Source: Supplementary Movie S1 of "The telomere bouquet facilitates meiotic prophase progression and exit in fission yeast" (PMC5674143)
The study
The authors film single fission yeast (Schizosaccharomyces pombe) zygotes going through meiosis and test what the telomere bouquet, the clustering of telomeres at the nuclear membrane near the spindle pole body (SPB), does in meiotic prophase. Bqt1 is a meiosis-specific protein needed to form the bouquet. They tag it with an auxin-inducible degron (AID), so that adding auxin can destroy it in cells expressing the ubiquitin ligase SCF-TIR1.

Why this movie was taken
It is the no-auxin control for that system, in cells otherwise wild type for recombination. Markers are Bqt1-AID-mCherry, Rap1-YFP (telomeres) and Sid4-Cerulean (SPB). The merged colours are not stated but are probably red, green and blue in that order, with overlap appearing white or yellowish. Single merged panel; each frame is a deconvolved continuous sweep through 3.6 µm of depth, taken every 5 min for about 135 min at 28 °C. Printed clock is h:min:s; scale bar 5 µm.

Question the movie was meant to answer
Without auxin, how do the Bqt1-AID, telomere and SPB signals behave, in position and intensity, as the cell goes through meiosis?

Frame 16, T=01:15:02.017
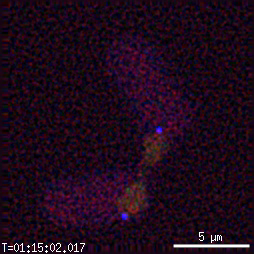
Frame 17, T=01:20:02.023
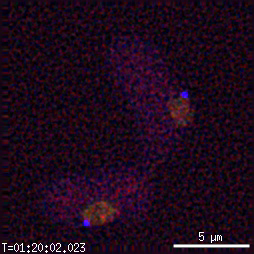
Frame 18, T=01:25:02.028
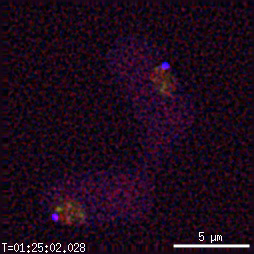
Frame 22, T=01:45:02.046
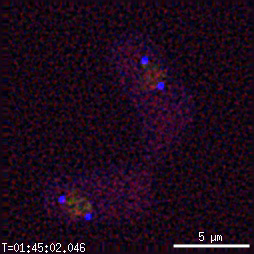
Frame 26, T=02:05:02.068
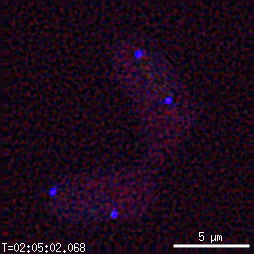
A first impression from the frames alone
Nuclear Bqt1 rises again between the divisions, then falls a second time as SPBs separate. Seen: the nuclear Bqt1 haze is low at 75 min, more than doubles by 95-100 min in both sister nuclei alike, drops sharply at 105 min when each Sid4 focus becomes a pair, and is near a third of its peak by 115-120 min. Rap1 haze in the same nuclei changes far less, so focus, compaction or general dilution explain it poorly, and bleaching cannot produce the rise. Established: Bqt1 is known mainly as a meiotic prophase bouquet protein, so a second nuclear pool without a visible bouquet is not explained by the background. Inference: Bqt1 may be destroyed or exported at each division entry and remade or re-imported in between. Leaky TIR1 activity on the AID tag could contribute to the falls but would not by itself explain the timing.

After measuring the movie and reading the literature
Bqt1 refills yeast nuclei between meiotic divisions
In one filmed fission yeast cell, a protein known for gathering chromosome ends before meiosis became concentrated again in both daughter nuclei between the two meiotic divisions, then dropped as the second division began.

Tests that would settle cause (free nuclear mCherry, untagged or photoconvertible Bqt1, proteasome or CDK inhibition) cannot be run here, and no other movie can repeat the result. What follows concerns one cell with two nuclei.

Bqt1 helps tether telomeres to the spindle pole body in meiotic prophase, and the paper describes its foci as disappearing at the start of meiosis I. In this control cell, diffuse nuclear Bqt1 remains afterwards and climbs again between the divisions. In 2 of 2 nuclei, excess over cytoplasm goes from 23.5 and 29.9 at 75 min to 57.5 and 57.7 at 100 min. It halves by 105 min, when each Sid4 focus has become a pair, and is near 14 by 115 min. Cytoplasmic discs of that size have an SD of 4.75, and a second segmentation gives the same means.

Some measurements narrow this. The rise dips at 85 min. The earlier fall in meiosis I is clear in the top nucleus only. Rap1 means shift partly in step, up 22% in one nucleus and down 30% in the other. The integrated rise in the bottom nucleus is small if SPB pixels are left out.

The usual artefacts still fail. Background is steady and bleaching cannot raise a signal. Integrated Rap1 is nearly flat while integrated Bqt1 rises about twofold and then falls two- to threefold. In the auxin movie, prophase nuclei with strong Rap1-YFP are dimmer in red than cytoplasm; later frames read 0 to +8 with poor masks, so that control is not stage-matched. A general change in nuclear import remains possible.

Fig. S11c, Bqt1-mCherry without the AID tag, seems by eye to regain nuclear haze at 310 min after none at 290. That speaks against leaky degron activity as the cause, in one further cell.

Whole-cell red neither rises as nuclei fill nor falls at the 105 min drop, hinting at movement rather than turnover. But cytoplasm shows no consistent gain and much of its red is not Bqt1, so this is undecided. Virtual nuclear envelope breakdown belongs to anaphase II and fits only the final loss near 125 min.

The nearest known record is the source paper. Fig. 7a prints these frames, but text and legend speak only of foci. Other papers opened do not describe it in the passages found; the original Bqt1 report was not read. What is new is the measured second rise and fall in one cell. Generality, cause and function are untested.

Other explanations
1) Periodic destruction and resynthesis (APC/C or SCF). For: matches the timing; no clear cytoplasmic gain at 105-115 min. Against: no whole-cell dip at the drop, a weak test. Likelihood 0.3; an alternative mechanism within the best explanation, not exclusive of it.
2) Generic change in nuclear import, or compaction. For: nuclei are compact at 90-100 min and spread at 105-115; Rap1 mean shifts partly in step. Against: integrated Rap1 nearly flat. The decisive test, free nuclear mCherry, cannot be run here. Likelihood 0.25 for import-wide change, under 0.05 for compaction alone.
3) Virtual nuclear envelope breakdown: placed in anaphase II. Fits the loss of Bqt1 and Rap1 at about 125 min, not the fall at 105. Likelihood under 0.05.
4) Leaky TIR1 on the AID tag: the paper concedes slight destabilisation. It cannot make a rise; could add to the falls. S11c without AID seems to show the rise. Likelihood 0.05 as main cause.
5) Focus, bleaching, bleed-through or display scaling: steady background, wrong sign for bleaching, flat Rap1. Likelihood under 0.05.

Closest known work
Nearest: PMC5674143 (source, opened): same cell, images printed in Fig. 7a, only loss of foci described. Left as new: naming and measuring the second nuclear rise and fall in that one cell.
PMC4660835 (opened): cites earlier work that Bqt1 and Bqt2 leave telomeres at the onset of the first division; Rap1 phosphorylation peaks at meiosis I but is dispensable for bouquet dissociation. The passages read say nothing on nuclear Bqt1 between divisions.
PMC4735346 (opened): nuclear and cytoplasmic proteins mix at anaphase II; later than the fall here.
PMC8061692 (opened): meiotic protein atlas; keyword search found no passage on Bqt1.
PMC7469465 (opened): proteome of the interval between divisions; no bqt in its text, data tables not available.
PMC5017736 (opened): Bqt1 as LINC connector in prophase; nothing found on this interval.
The original Bqt1/Bqt2 report was not found in the open searches and not read; it may contain this.

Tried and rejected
A first segmentation with a low green threshold swallowed cytoplasm and was dropped. A check excluded SPB pixels from its integrals and made the bottom nucleus rise only slightly; a check kept them and used fixed discs, so the integrated rise in the bottom nucleus depends on that choice while its mean rise does not. A return of Bqt1 to the SPB was tested: red at Sid4 spots sometimes exceeds local haze (frames 18 and 20, bottom) but not consistently, so it is not claimed. Cytoplasmic mass balance in fixed ROIs was too noisy to separate export from destruction. S11c could not be measured because no figure files were in the sandbox.

